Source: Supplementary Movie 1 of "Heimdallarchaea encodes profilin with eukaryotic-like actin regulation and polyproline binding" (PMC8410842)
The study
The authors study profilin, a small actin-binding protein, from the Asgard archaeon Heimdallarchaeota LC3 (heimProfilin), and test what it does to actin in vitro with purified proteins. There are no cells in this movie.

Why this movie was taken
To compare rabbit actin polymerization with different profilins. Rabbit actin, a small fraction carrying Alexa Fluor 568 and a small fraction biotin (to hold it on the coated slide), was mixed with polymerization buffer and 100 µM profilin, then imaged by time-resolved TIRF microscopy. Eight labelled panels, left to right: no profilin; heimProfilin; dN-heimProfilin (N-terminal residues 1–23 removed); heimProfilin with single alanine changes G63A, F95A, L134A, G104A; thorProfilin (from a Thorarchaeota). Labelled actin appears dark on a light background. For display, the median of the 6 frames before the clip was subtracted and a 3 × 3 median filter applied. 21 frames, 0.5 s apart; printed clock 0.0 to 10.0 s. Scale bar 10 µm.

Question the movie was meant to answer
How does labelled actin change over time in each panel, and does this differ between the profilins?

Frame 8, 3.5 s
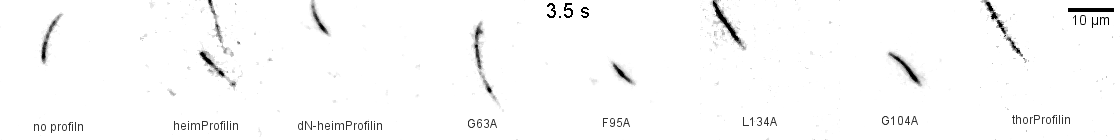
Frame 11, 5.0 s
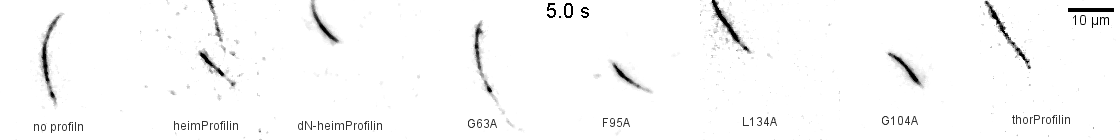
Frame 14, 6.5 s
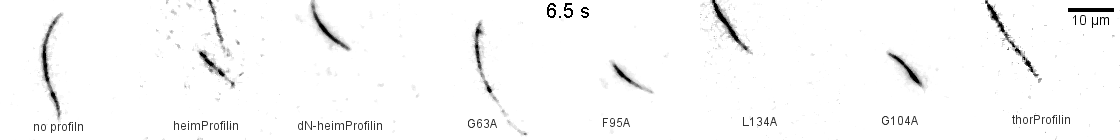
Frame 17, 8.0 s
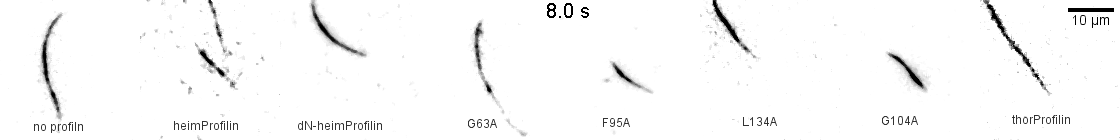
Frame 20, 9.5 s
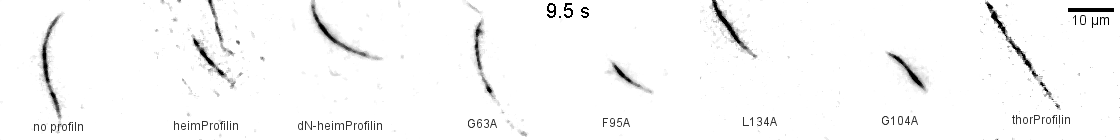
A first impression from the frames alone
The thick L134A shaft stops at a fixed point while a thin leader keeps creeping past it. Seen: the saturated shaft jumps about 4 µm between 2.0 and 2.5 s. From about 3.0 s its thick end stays at one point to the end of the clip. Beyond it a much paler, thinner, shallower-angled extension continues, its tip gaining very roughly 3 µm between 4.0 and 10.0 s, about 0.5 µm/s by the printed clock. This corrects my notes, which called L134A essentially stalled. Inference: the shaft may be a bundle whose follower filaments stopped or ran out together, with one or a few leader filaments overhanging. Leader growth and bundle thickening would then be separate processes that L134A could affect differently.

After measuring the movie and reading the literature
Thick actin streak stops; thin tail keeps extending
In the panel labelled L134A a thick actin streak stops lengthening after about 3 seconds while a fainter tail extends about 3 micrometres further; this is real in one streak, but the paper already plots such a pattern, and whether it is growth or a ready-made bundle settling on the glass cannot be told.

The tests that would decide the mechanism (raw unclipped data, single-filament intensity, z position, a verified clock) could not be run. The description, however, holds for the one streak in the panel labelled L134A. Between 2.0 and 2.5 s the saturated streak gains 3.9 µm in one frame. Its thick end then stays put: the first unsaturated point moves 0.04±0.07 µm/s, though noisier fronts do not exclude a slow creep. Beyond it a paler, beaded extension at a shallower angle goes on, and its tip advances from 13.3 to 16.1 µm between 4.0 and 10.0 s, 0.47±0.08 µm/s. There is no drift. The shaft is clipped, so the tail's relative brightness (0.58 falling to 0.20) is an upper bound, and the tail has several steps rather than being one uniform leader.

A bundle is plausible: the chamber holds 0.5% methylcellulose, and more than 0.2% bundles actin without a crosslinker. Growth is doubtful. The jump is about 2,900 subunits/s and the tail about 175/s, against about 14/s at 1 µM actin and about 500/s with saturating mammalian profilin-actin. The mix had polymerized for 5 min before injection, and the authors themselves regarded sudden arrivals as pre-polymerized filaments binding the glass. I favour a tapered, pre-formed bundle settling on the surface (about 50%), with staggered growth second (about 35%). Two results hold me back. The streak as a whole hardly brightens after arrival (median 1.05), so gradual settling shows only in the tail; and all 7 measured panels have steps above 1,400 subunits/s, with dN-heimProfilin and thorProfilin advancing steadily at about 2 µm/s, which a wrong clock would explain as well.

Nothing ties the pattern to L134A. From 4 s on it is clear in 1 of 7 measured panels, weak in F95A (tip 0.19±0.15 µm/s past a fixed thick end), and related in dN, whose thick end lags a fast tip; three panels advance at both ends of the taper and G63A has stopped. heimProfilin was not measured, and there is one streak per condition.

The paper already displays it: Fig. 3b's L134A kymograph has a nearly fixed saturated block and a dim zone extending beyond it, and Fig. 3c shows thick shafts with thin ends. The passages read give only a mean speed. One caution emerged: Fig. 2a shows this streak as G63A and the movie's G63A streak as L134A; F95A and G104A also look exchanged. Figs. 3b and 3c fit the movie, so Fig. 2a is probably mislabelled (inference).

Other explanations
1. Staggered growth of a real bundle, stalled followers with leaders overhanging (the first reader's reading), about 35%. For: stepped intensity, tip advance, fixed shaft end, tail brightening after arrival, little brightening of the shaft, steady fronts in dN and thorProfilin. Against: speeds 6-100 times too high if the clock is right; no pale leader seen ahead of the shaft at frame 6. It needs a wrong clock, although the Methods give 500 ms exposures and 21 frames = 10.5 s.
2. Separate filaments meeting or crossing at about 48 px, about 10%. For: different angle (43° against 55-58°). Against: continuous, smooth path.
3. Display artefact (clipping, 6-frame-median subtraction, 3x3 filter), about 5%. Clipping sharpens the border and hides shaft thickening; but the drop at 46-50 px and the tip advance also appear in the cross-integrated signal.
L134A-specific effect: no support from one streak per condition. The clear case is 1 of 7 panels, with a weak case in F95A and a related one in dN, and the mutant name of this streak differs between the movie and Fig. 2a.

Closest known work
Nearest: PMC8410842 (source, opened), Fig. 3b plots a similar fixed thick zone and advancing dim zone for L134A without comment. Left as new: only the measured numbers and the note that labels differ between the movie and Fig. 2a.
PMC9479110 (opened passages): fascin bundles growing with profilin-actin have dimmer growing ends and contain bundled and single-filament stretches. Same: bright body, dim end. Differs: the dimness comes from different labelling, and a crosslinker is present.
PMC2443286 (opened passages): methylcellulose above 0.2% w/v bundles F-actin without crosslinkers; in the passages read, nothing on end dynamics.
PMC10216264 (opened passages): 13.67 subunits/s at 1 µM actin by TIRF, a speed benchmark.
PMC6867828 (opened passages): about 500 monomers/s at saturating mammalian profilin-actin.
PMC3281059 (search result only): bundling in actin motility.

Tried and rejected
Drift (within 0.1 px). Tip flicker without net advance (rejected over frames 7-21: positive slopes excluding zero at all five tip thresholds; over frames 11-21 two of the five are barely resolved). Creeping thick end: not seen at the first unsaturated point or the 80% front, not excluded by the noisier fronts. My earlier statement that F95A and dN do the same was too wide; the same-window comparison narrowed it to 1 clear case, 1 weak, 1 related of 7. Brightening after arrival as a test of settling: tail yes, whole streak almost none; undecided. Lateral wobble: SD 0.07-0.17 px in the shaft, 0.27-0.40 px in the tail, but the tail is dimmer, so undecided. Single-filament calibration not possible. Literature search limited to PMC titles and abstracts.

